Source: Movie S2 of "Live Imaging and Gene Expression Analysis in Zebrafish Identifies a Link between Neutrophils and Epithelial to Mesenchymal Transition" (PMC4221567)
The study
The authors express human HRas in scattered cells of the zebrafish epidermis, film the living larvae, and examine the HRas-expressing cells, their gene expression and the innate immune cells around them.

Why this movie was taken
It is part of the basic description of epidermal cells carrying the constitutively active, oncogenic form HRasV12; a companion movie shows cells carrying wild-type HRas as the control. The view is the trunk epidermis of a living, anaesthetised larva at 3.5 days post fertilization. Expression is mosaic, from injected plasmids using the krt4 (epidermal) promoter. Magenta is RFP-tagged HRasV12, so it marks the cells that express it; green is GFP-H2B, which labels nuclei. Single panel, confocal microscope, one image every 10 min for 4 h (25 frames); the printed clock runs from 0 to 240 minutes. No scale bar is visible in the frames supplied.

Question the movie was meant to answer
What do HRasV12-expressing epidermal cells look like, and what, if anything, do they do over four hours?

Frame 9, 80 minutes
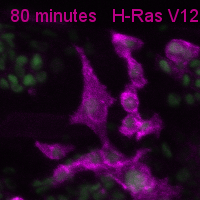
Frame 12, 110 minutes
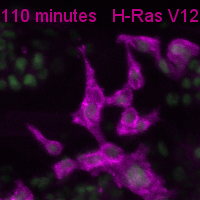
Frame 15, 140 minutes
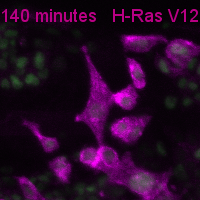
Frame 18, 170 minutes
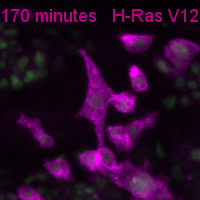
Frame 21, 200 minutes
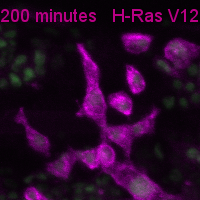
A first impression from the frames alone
The nucleus makes a round trip inside a cell whose side fork stays nearly fixed. Seen: the nucleus goes to the lower end by about 100 minutes, stays until about 160, then moves to the upper end in steps while the side fork stays nearly in place. Inference: the nucleus is transported independently of whole-cell migration. This kind of shuttling is unusual for an epidermal cell, and its link to HRasV12 is unknown.

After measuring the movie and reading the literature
Nucleus travels down and back inside elongated Ras cell
In one elongated zebrafish skin cell carrying oncogenic Ras, the nucleus moves about 34 pixels down the cell and about 40 pixels back up in four hours while a small side branch stays nearly in place for most of that time; part of the cytoplasm moves with it, so it is not clear that the nucleus is carried on its own.

Two limits come first. This is one cell making one round trip, and the mechanism cannot be tested: the movie has no cytoskeletal, centrosome or depth information, and the other HRasV12 movies opened last 30 min without a nuclear label.

What is seen is clear. A spindle-shaped HRasV12 epidermal cell has a thin upper arm, a side fork and a lower neck touching neighbours. Its nucleus goes from y = 79 px at 0 min to 113 px at 100 min, waits at 110-112 px until 160 min, and returns in two runs to 74 px at 240 min (second tracker). Large steps of 9-16 px per 10 min alternate with quieter periods. Upper-left background drift along this axis is within about 1.5 px. In the wild-type HRas movie 0 of 7 nuclei moved more than about 4 px, but those cells are flat polygons, so shape alone could explain the contrast.

The fork claim holds from frame 8: the fork spans 11 px and the nucleus 40 px. Earlier the fork slid 17 px downward and was remodelled.

Does the nucleus travel independently? Partly. Its position relative to the cell centroid swings from -4 to +11 to -10 px along the axis, and frame-to-frame it is barely coupled to the fork (r = 0.20). Yet the cytoplasm moves too (frame-to-frame r = 0.66, less than half the distance). The upper arm thins from about 15 to 2.6 px and refills to 16.5 px, and the upper tip advances. I favour cell-body translocation with a reversal in an anchored cell, at about 60%, with independent nuclear transport at about 28%; the two may combine. Evidence against my reading includes the changing offset, a final frame in which the cytoplasm centroid moved the other way, and lag analysis that failed to show the arm leading.

Extending it failed: of six HRasV12 cells measured, only this one shows sustained to-and-fro; two of the other five were too poorly outlined to count either way.

Fig 2E shows this cell at 0, 2 and 4 h, so the displacement is in print but unremarked in the passages I read; its arrows mark extensions. Nuclear to-and-fro in bipolar cells is known from patterned glioma cells, uncoupled from the cell in C6 and coupled in U87. What remains is one in vivo example in transformed epidermis. Many HRasV12 and similarly elongated control cells, filmed in 3D at 1-min intervals with membrane, nucleus and centrosome labels, would decide it.

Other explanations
1. Nucleus moved by intracellular forces largely independently of the cell body (first reader; C6-glioma-like). For: offset within the cell reverses from -4 to +11 to -10 px along the axis, and nucleus-fork coupling is weak. Against: cytoplasm, arm and upper tip change together with it. About 28%. It and the best explanation may both operate.
2. Passive displacement by neighbours touching the right side (fr 10-20) or the neck. For: contact seen; it is lost at about fr 21-22, before the last run. Against: downward movement began at fr 4, before the contact, and the fr 17-18 jump happened during it. About 8%.
3. Two overlapping cells, the fork belonging to another. For: bright RFP arcs near the nucleus, fr 7-12; no z-data. Against: one nucleus, continuous outline, fork still part of the same narrow body at fr 24-25. About 3%.
4. Drift or tracking artefact. Against: drift far smaller than 34-40 px and two trackers agree. Under 1%.
5. Pre-mitotic movement: no rounding or condensation by 240 min; later times unseen.

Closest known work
Nearest: PMC3972233 (opened, passages; correction PMC4079688 opened in full), Kiss et al. 2014: nuclei oscillate in glioma cells made bipolar on lines, uncoupled from the cell centroid in C6 and coupled in U87; it cites earlier auto-reverse nuclear migration in glioma cells and fibroblasts. Same: to-and-fro nuclear travel in an elongated cell. Different: culture and repeated cycles. Left as new: a single in vivo example in an HRasV12 larval epidermal cell.
PMC12392504 (opened, passages): model of MDA-MB-231 cells hopping between two adhesive islands; reversal under confinement, different system.
PMC2791877 (title and opening only): stochastic nuclear migration in zebrafish retinal neuroepithelium; in vivo, different epithelium.
PMC8891495 (opened, passages) and PMC7226149 (opened, passages): Ras-transformed zebrafish keratinocytes; no nuclear travel in the passages read.

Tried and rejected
Extension to other HRasV12 cells: 5 others measured. Left slender cell: offset range 6 px, no reversal, although the nucleus was displaced 25 px with the cell. Top-right 4 px, upper oval 5 px. Top cell 12 px and second oval 18 px were single-frame jumps or outlines that changed between one and two cells or were cut by the printed text, so not counted as positives, and they are not clean negatives either. Most of these cells are short, leaving little room to move.
First nuclear segmentation failed at fr 24, replaced and cross-checked. Weighted-centroid tracks of HRasV12 background nuclei slipped to neighbours and were discarded. 'Arm leads nucleus' not established. Fork from another cell judged unlikely. First drift script failed on an argument.

